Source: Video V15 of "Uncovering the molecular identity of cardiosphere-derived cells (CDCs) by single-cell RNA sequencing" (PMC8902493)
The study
The authors compare CDCs, grown from human heart biopsies through 3D spheres and growth factors, with other cardiac cells, and test extracellular vesicles (EVs) they release. They also put neonatal patients' cardiac fibroblasts (CFs) through the same sphere and growth-factor culture, giving CF sphere-derived cells (CFSPhs).

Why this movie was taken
It belongs to the CF scratch (wound healing) assay. A cell layer is scratched and followed in serum-free medium, here most likely with CFSPh-EVs added. The matching endothelial assay used mitomycin C to block proliferation; the CF assay was done analogously. Whether these CFs are mouse or human is not clear from the text. Single grey view, apparently label-free, with no colour marker. The printed clock runs from day 0, 0:00 to day 2, 0:00 (48 h). A scale bar, apparently 300 µm, is at lower left.

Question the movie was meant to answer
How do cardiac fibroblasts bordering a scratch behave over two days when given CFSPh-EVs?

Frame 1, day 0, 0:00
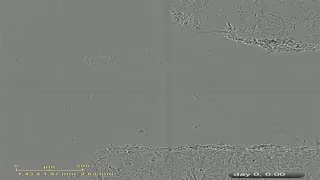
Cardiac fibroblasts, the heart's matrix-making stromal cells, form an adherent layer held to the dish by integrin adhesions and linked to neighbours by cell contacts and matrix. Scratching removes neighbours and frees space. In fibroblasts generally, edge cells then polarise, push out Rac- and Arp2/3-driven lamellipodia, grip the substrate and pull their rear forward by actomyosin contraction, often moving as loosely connected individuals rather than as a tight sheet. The test is whether vesicles from CFSPhs, probably added here, support this movement through the proteins and RNAs they carry. Serum-free medium removes serum's growth-factor drive, and mitomycin C, if used, blocks division, so closure would mostly report migration.

At time zero the wound is fresh and essentially uncolonised. Two fibroblast layers face each other across roughly a millimetre, judging by the printed field size, and the cell-free area also extends past their ends. The lower layer is dense, with a fairly straight margin. The upper one is patchier, and its thick, rough border suggests cells rolled up or bunched by the scratch, with a few strands and a spur projecting. Scattered specks and a faint granular patch in the gap could be remnants or stray cells. One frame cannot show migration or a vesicle effect.

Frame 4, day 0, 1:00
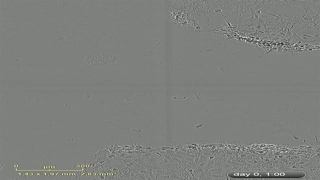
The fibroblasts are still in the early, edge-remodelling phase: neither front has clearly advanced in the first hour, but the border cells are reshaping. On the upper layer, the bunched margin looks narrower and slightly drawn back, while the short spur now reaches into the gap as thinner processes. Actomyosin tension, released on the side where neighbours were lost, probably compacts the rim while actin-driven protrusions begin testing the bare substrate. Rolled-up material simply settling could also narrow it.

Along the lower layer, the margin has become lumpier and more refractile in places, consistent with border cells rounding or piling up as they reorganise their adhesions. An elongated, dark cell stands alone about 0.2 mm out in the open space, where it already lay when the wound was made. It is therefore more likely a survivor of the scratch, or a cell that settled there, than a scout that walked out within the hour. New specks in the gap may be settled cells or debris. This is too early to credit the vesicles, and there is no untreated comparison here.

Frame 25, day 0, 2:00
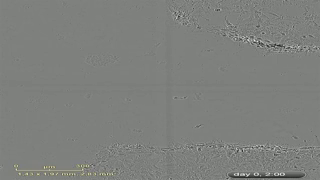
The fibroblasts are still reorganising their wounded edges rather than closing the gap; neither margin shows a clear net advance. On the upper layer, the thin processes of the spur are gone, leaving a small dark spot beside a faint, low fringe. They were therefore short-lived, so my reading of them as early probing was premature: they may have been unstable protrusions or strands of cell and matrix pulled loose by the scratch. The fringe could be a thin lamella spreading where they stood, but it is too faint to be sure.

The rim behind it has drawn into a more continuous, aligned band, and several fine strands within the layer have given way to compact spots. Contraction by actomyosin, with weak adhesions letting go, would explain both, though loosened debris could contribute. The possible scout near the lower layer has changed outline but hardly moved, so it looks attached and is not yet migrating.

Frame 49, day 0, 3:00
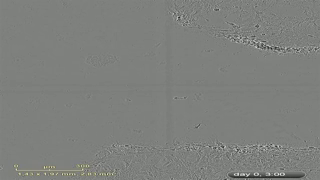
The upper fibroblast border is making its first small outward move, which is closer to early spreading than to gap closure. The rim now lies slightly farther into the open space along much of its length, while specks in the gap hold their places, so a shift of the view is not the cause. The rim has also lost its tight, dark line and become a broader, granular band, partly covering the faint fringe seen before. That fits edge cells loosening from the bunched margin and taking hold of bare substrate through new integrin adhesions, probably behind actin-driven lamellipodia. A rolled edge relaxing outward would look similar, so sustained advance has yet to be shown. This outward shift reverses the earlier tightening.

The lower layer's border is more refractile and irregular, with short projections but little net advance. The possible scout has become darker and more compact without travelling, so it is changing shape in place rather than migrating.

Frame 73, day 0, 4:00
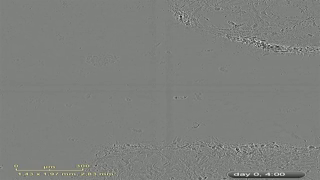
The lower fibroblasts are the first to send out distinct processes, while the upper layer holds the ground gained last hour without a clear further advance. From the lower margin, narrow spikes now reach up to about 90 µm into the gap at two or three places, although the cell bodies behind them have not moved. Border cells there are probably extending actin-rich fronts over bare substrate; their straighter, less bunched edge may let them start sooner.

The upper border keeps nearly the same outline, but faint, fine streaks extend a short way beyond it. These could be thin protrusions or retraction-like fibres; they are near the limit of what this view resolves. Behind the rim, two compact spots have gone, a beaded strand has appeared nearby and another dark body has become branched. Cells inside the layer are probably changing shape and attachment too, although loose material could shift in the same way.

The isolated cell in the open space is paler and curved, still in place: it may be flattening again after its compact phase, which fits shape cycling rather than travel.

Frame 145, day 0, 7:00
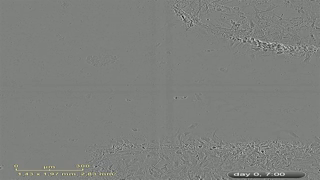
The edge fibroblasts are moving from reshaping to outgrowth, and both layers now send elongated cells or processes into the gap. Along the upper rim, last hour's faint streaks have persisted and lengthened over three hours into distinct spikes pointing away from the layer, so they are more likely protrusions of polarising cells than retraction fibres. The thick rim behind them has barely advanced. Probably actin assembly and new adhesions are extending the fronts before actomyosin can pull the bodies out of the crowded border.

The lower layer's sharp margin has frayed into a looser fringe of spindle-shaped cells, including at its free corner, which fits individual fibroblasts loosening from neighbours rather than a sheet advancing. The possible scout faded early in the interval, and only faint, thin outlines remain there, so it has probably flattened.

The centre of the gap is still uncolonised. Without an untreated comparison, this outgrowth cannot be credited to the vesicles.

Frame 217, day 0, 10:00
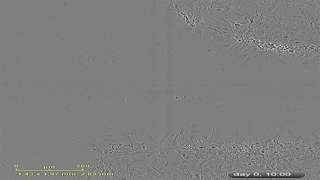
The border fibroblasts are now turning outgrowth into early dispersal, as the spikes noted earlier keep lengthening hour by hour instead of retracting. Along the thinner part of the upper rim they form a comb of nearly parallel, spindle-shaped cells or long processes aimed into the gap, and the bunched rim behind is thinner and less refractile without having shifted much itself. It is therefore probably feeding the gap by releasing cells: they flatten as they grip free substrate, with neighbours on one side biasing Rac-driven protrusion outward. Behind the rim, cells also look more elongated, suggesting that motility is spreading into the layer.

The lower fibroblasts' fringe is denser and reaches further, with slanted spindles standing out separately and the free corner fraying too. This supports loosely connected migration over sheet advance. The middle of the gap remains empty, its specks fixed in place and so probably debris or non-migrating cells.

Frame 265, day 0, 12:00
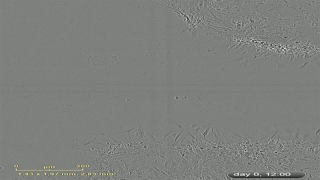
The fibroblasts are now starting to move cell bodies, not just processes, off the crowded borders. Ahead of the upper rim, a dark, compact body has appeared by 12:00 among the outgrowths where there was only a streak an hour earlier, and a long spindle stands out further along. The outgrowth has also spread to the thicker part of the rim, which had lagged. Actomyosin contraction is probably pulling nuclei and rears forward once front adhesions hold, though a cell rounding in place could also make a dark body. The rim itself stays put but is thinning in places, and the bunched corner of this layer has loosened, supporting the idea that it supplies cells.

Along the lower layer, fringe cells fan out at different angles, and a branched cell stands apart near the free corner. This suggests weak coordination between neighbours, with each cell steering its own protrusions. The tips gained only tens of micrometres at most, so the gap remains wide open.

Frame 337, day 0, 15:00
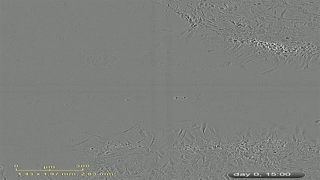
The fibroblasts are now dispersing as individual migrating cells. Ahead of the upper rim, a small faint cell has stretched into a long, slender spindle over three hours, its outer end reaching further into the gap, and by 15:00 a thin arc seems to join it to the rim. Nearby, a dark thickening along one outgrowth shifts outward by a few tens of micrometres between 13:00 and 15:00, the best sign yet of a body following its front, as expected if actomyosin pulls it toward new adhesions. The compact body I took for an emerging cell at 12:00 became a streak within an hour, so it may only have rounded briefly.

The rim stays put and refractile, so most bunched cells remain there. In the lower fringe, one cell contracts into a dark star, then elongates again, while cells at the free corner spread sideways as well as across the gap. They are apparently steering toward any open substrate. The wound centre remains empty.

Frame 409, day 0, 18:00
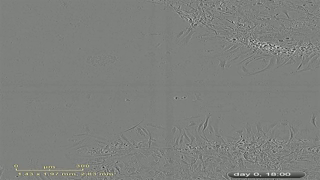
The fibroblasts leaving the upper rim are now turning and spreading sideways as much as crossing the gap. The leading end of the long, slender cell ahead of that rim advances by roughly 70 µm, almost parallel to the margin, with its largest gain after 17:00. Its arc and neighbouring thin outlines gradually enclose an almost complete oval of apparently bare substrate. I suspect several elongated cells are following one another's flanks, each bending as its leading adhesions steer actin-driven protrusion; the outline of one very broad, flat cell is a weaker alternative.

Further along, a spindle becomes darker and more compact while shifting only slightly sideways, perhaps contracting before its next extension. Beyond the upper layer's free corner, a faint streak drifts about 60 µm into open space over the three hours, probably a very flat cell that has already left the layer. At the lower layer, the star-shaped cell stretches into a tall spindle whose tip lies nearly 80 µm further into the gap, and another cell curves into an arc. The wound centre stays empty: much of this motility does not yet produce closure.

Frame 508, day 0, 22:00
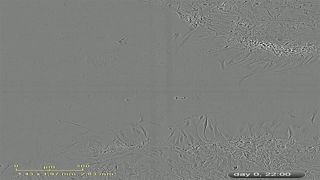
The lower fibroblasts now release their first clearly detached cell. Near the free corner, the cell that had stretched between the fringe and a tip far into the gap still spans that distance at 20:00; by 22:00 its rear has moved up about 100 µm and it stands as a short spindle with clear space behind. Rear adhesions probably failed, and actomyosin pulled the body to the anchored front.

The faint, flat cell beyond the upper layer's corner thickens into a distinct lone cell around 19:00, elongates, branches and shifts about 120 µm away from that layer in three hours while specks hold still. Because the faint streak leads back toward the corner, it more likely left the layer than settled from the medium. From the same corner, a bundle of processes now reaches roughly 200 µm into the open.

The oval beside the upper rim breaks up by 20:00, and its outer cell swings its free end roughly 80 µm toward the wound centre. Separate slender cells remain, supporting the several-cell reading. At the lower free corner, another thin process reaches about 100 µm outward, mostly parallel to the scratch. Free substrate, rather than the opposite edge, still seems to guide cells.

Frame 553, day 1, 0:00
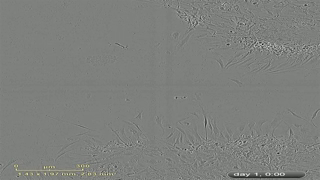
The upper layer's border fibroblasts now reach full detachment too: one cell completes a migration step and leaves. By 23:00 the long, slender cell that pointed into the wound is gone as a line, and a small, compact cell sits close to where its leading end was. By midnight it has re-stretched into a spindle lying at a new angle, with clear space behind it. Most likely its rear adhesions let go and actomyosin tension pulled the body up to the anchored front, after which it re-polarised.

The lone cell in open space stays branched for an hour, then resolves into a single unbranched spindle, as if one protrusion had won over its competitors, while its body drifts only some 30–40 µm.

In the lower layer, the detached cell near the free corner stays apart and advances slightly. A tall spindle sends a faint, thin process further toward the centre, and a dark thickening now lies along the outgrowth at the free corner, possibly a body following its front. The upper rim becomes less refractile and more broken up, which could mean flattening or release. The gap remains largely open.

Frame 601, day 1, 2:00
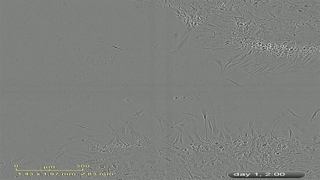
The fibroblasts already out in the gap are in an extension phase, spreading new fronts more than moving their bodies. The lone cell far from the upper layer shortens into a compact rod by 01:00, then stretches to roughly twice its length, mostly further into open space. The cell that detached from the upper layer also comes close to doubling its length, but extends at both ends, obliquely across the gap. Its body shifts only about 20 µm, as if rival actin-driven fronts are pulling against each other.

In the lower layer, the tall spindle shows the opposite half of the cycle: its dark body shifts about 60 µm toward its tip, leaving a thin tail. This fits actomyosin drawing the nucleus forward before rear adhesions release. A nearby angular cell reorients sideways.

Ahead of the upper rim, spindles straighten and align with modest gains. The rim is at least as refractile as before, so its recent fading was not steady flattening or release. The gap centre remains open.

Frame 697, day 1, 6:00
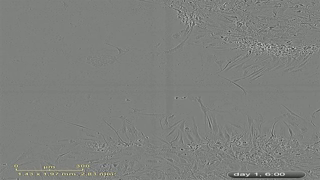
The lower fibroblasts make their strongest push toward the wound centre so far, and the cells already out in the gap begin to turn toward the opposite side. The tall spindle's body shifts further, it sends out a faint, forked process by 03:00, and by 05:00 this has thickened into a long, distinct extension level with the fixed pair of specks. Renewed actin protrusion followed by cytoplasm filling a firmly adhered front would explain the order. Beside it, a very thin line appears parallel to the scratch, level with the angular cell, while that cell's dark part ends near the fringe; whether the line is its long process or a second, flat cell is not resolved.

The detached cell now bends one end toward the opposite layer, so its two-way extension is becoming directional. By 06:00 a spindle from the upper comb appears to touch its flank, though overlap without adhesion would look similar.

The lone cell withdraws its long outward process and branches again, but its body drifts about 40 µm deeper into the gap. It is changing heading rather than returning to the upper layer. At that layer's corner, the bundled processes curve on into the open. The gap remains far from closed.

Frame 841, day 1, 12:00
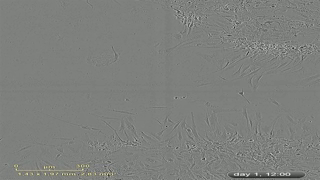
The fibroblasts now feed the gap from both sides, by contraction-driven steps of single cells. The cell that left the upper layer straightens by 08:00, pushes its front about 100 µm on, and after 09:00 pulls in its rear, leaving what may be a scrap of tail behind. It ends as a compact, wedge-shaped body with a thin forward process, roughly 80 µm nearer the opposite layer. Rear adhesions probably failed under actomyosin tension. A thin spindle from the lower side shortens abruptly after 09:00 and shifts roughly 90 µm, so cells from opposite sides now lie at similar depth.

The comb spindle's process reached past the detached cell at 08:00 and the two were apart by about 09:00, so they crossed rather than joined.

The lower tall spindle's extension thins by 09:00 and breaks up by 10:00, leaving only a small, pale branched piece near its end; that push was largely reversible. Closer to the lower layer, two thin cells glide past each other parallel to the scratch, each by about 100 µm, one of them the cell that had detached near the free corner. The lone cell becomes unbranched and migrates about 60 µm toward the lower layer. Closure remains partial.

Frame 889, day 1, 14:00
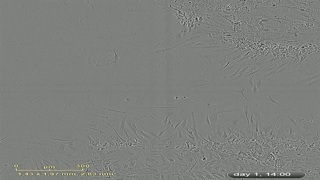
The fibroblasts ahead of the upper rim continue their alternating steps, and two more cells now seem to leave the comb. A curved pair with converging leading ends shifts a few tens of micrometres into the gap, mostly by 13:00, and open space appears behind it. Rear adhesions probably released as actomyosin drew the bodies forward, although a very thin tether could be missed.

The earlier-detached, wedge-shaped cell is respreading rather than travelling. Its dark body becomes paler and branched, with a new process reaching sideways from the broad end, so that end is now probing for a front and reversal remains possible. The nearby short spindle elongates and curves in place.

The comb behind straightens and some spindles lengthen, while the bunched rim stays much as it was. The lone cell shortens again and pauses. On the lower side, the two thin cells keep gliding in opposite directions parallel to the scratch, by about 40 µm each, so following the open strip along the layer remains as common as crossing it. Single-cell steps are narrowing the gap, but not sealing it.

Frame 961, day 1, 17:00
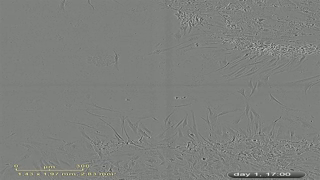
The fibroblasts have almost bridged the wound at one place, where single cells from the two layers converge. One member of the curved pair lengthens and darkens after 15:00, and by 17:00 its tip lies beside the wedge-shaped cell's process, with a spindle from the lower layer reaching close below. Touching fronts cannot be told from overlap here. In fibroblasts generally, such contacts can suppress protrusion at the touching side and redirect the cells. The wedge-shaped cell holds its place while its process shortens slightly, so its possible reversal has not become travel.

Another comb cell seems to be stepping out: its curved tip extends by 15:00, a darker body appears near it at 16:00, and by 17:00 a faint, short cell lies ahead with a thin forward process, probably after rear release. The short spindle grows about half again as long. The comb stays aligned and the rim persists, still refractile, so border cells remain bunched. Elsewhere the gap is open.

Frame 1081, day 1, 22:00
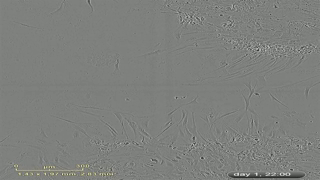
The fibroblasts now form a thin bridge across the wound, at the place where the two layers' single cells were converging. By 20:00 the curved upper cell and the lower spindle meet end to end, with a rounded cell lying over the joint; the line is continuous at 21:00, but by 22:00 the lower tip already lies beside the upper one, so overlap without lasting adhesion is likely. The rounded body is the wedge-shaped cell: it contracts by 18:00, reaches the junction, then passes to its other side and elongates slightly. Probably it lost adhesions under actomyosin tension and squeezed past or over its neighbours; it shows no division, and a loosening, dying cell is an alternative.

The lone cell lengthens, then draws up its rear and ends about 80 µm closer to the lower layer, so it keeps one heading. At the upper layer's corner, the leading slender cell separates from those behind by about 20:00. Elsewhere, cells still favour open substrate: comb spindles lengthen obliquely, free-corner cells extend mostly parallel to the scratch, and a slender cell enters the open area from beyond the field around 18:00 to 19:00 and travels roughly 100 µm. The bridge is local, and most of the gap remains open.

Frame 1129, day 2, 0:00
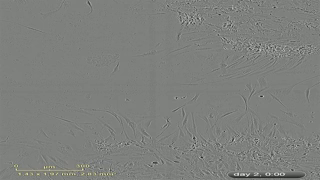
The fibroblasts end the two days by parting at their only bridge, so the wound stays largely open. The upper and lower bridge cells, whose tips already overlapped at 22:00, have clear space between them by 23:00, and the lower tip curves away by midnight. Contact inhibition of locomotion would fit, as would cells simply sliding past each other. Next to the upper cell, the short cell released earlier from the comb broadens into a faint fan, probably a flat lamella.

The compact cell that passed the junction has not respread: it shifts about 30 µm, then stays a round, dark body with a bright halo. It is losing adhesion, which makes dying or detaching more likely; mitotic rounding cannot be excluded, but no division follows.

On the lower side, the cell that had been gliding parallel to the scratch turns toward the upper layer and draws in its rear. The slender cell in open space pulls in its rear by tens of micrometres, and the lone cell edges on toward the lower layer, about 250 µm nearer to it than a day before. The bunched upper rim persists. Over 48 hours, the fibroblasts spread as single cells, some reversible and a few persistent; without an untreated comparison, any vesicle effect remains unjudged.

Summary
Cardiac fibroblasts at a scratch gain free substrate on one side. They probably extend actin-driven fronts, grip through integrin adhesions, then pull body and rear forward with actomyosin; the movie shows shapes, not these molecules. In the first 3 h, border cells mostly reshaped. The lower layer sent out the first spikes by 4:00, and by 7:00 both layers did so; a comb had formed ahead of the upper rim by 10:00. By 18:00 fronts were also turning sideways, enclosing an oval of bare substrate. One faint cell was probably already moving away from the upper layer's corner by then; a lower-layer cell clearly detached by 22:00 and one from the upper rim by 23:00, and more left the comb around day 1, 14:00. Most cells moved in cycles of extension and contraction, often reversing or standing still. The lone cell from the corner was persistent, covering about 250 µm toward the opposite layer during the second day, and two thin cells glided past each other parallel to the scratch. Cells from both layers met at day 1, 20:00, but parted by 23:00. One crossing cell rounded at the end. At 48 h the gap held scattered and aligned spindles but remained largely open, and the bunched upper rim was still there.

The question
The movie answers this partly. It shows clearly how these fibroblasts behave: they leave the borders as loosely connected individuals rather than as a sheet, after a delay of several hours, and partly colonise the gap without closing it. The frames at 0:00 (bare gap), 4:00 and 7:00 (first spikes), 22:00 (first clear detachment), day 1, 12:00 (cells well out from both sides) and day 2, 0:00 (still open) show this. It cannot show what CFSPh-EVs contribute: the treatment itself is inferred, and there is no identified untreated comparison. Two other scratch movies from the same study also show loose spindle fringes and incomplete closure at 48 h, but their treatments are not stated. The uneven borders limit any closure measurement, and the picture is compressed across the wound, so crossings look shorter than they are. No division was clearly seen, which fits blocked proliferation but does not prove it.

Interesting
1. The bunched upper rim stayed nearly in place for 48 h, losing only about a quarter of its contrast after 15:00, while spindles emerged beside it. Crowded cells may be trapped by mutual adhesion or matrix, or the rim may contain dying cells. Its persistence is clear; the cause is uncertain. Viability dyes, nuclear tracking and a barrier-made gap without scraping would test it.

2. Direction differed between cells. Comb cells ended long, parallel and slanted toward the larger open area, free-corner cells spread sideways, yet the lone cell kept crossing. Neighbour alignment or deposited matrix could steer crowded cells, while an isolated cell follows its own polarity. The paths are clear, the guidance a guess. Fibronectin imaging and gaps of different shapes would separate these.

3. The bridging cells met, then parted within hours. Eph–ephrin signals between colliding fibroblasts can trigger repulsion (PMC12205308), which could slow sealing, but another pair of cells simply crossed over each other, and this is one event. Membrane and N-cadherin imaging of many encounters, with and without EVs or Eph-receptor blockade, would test it.

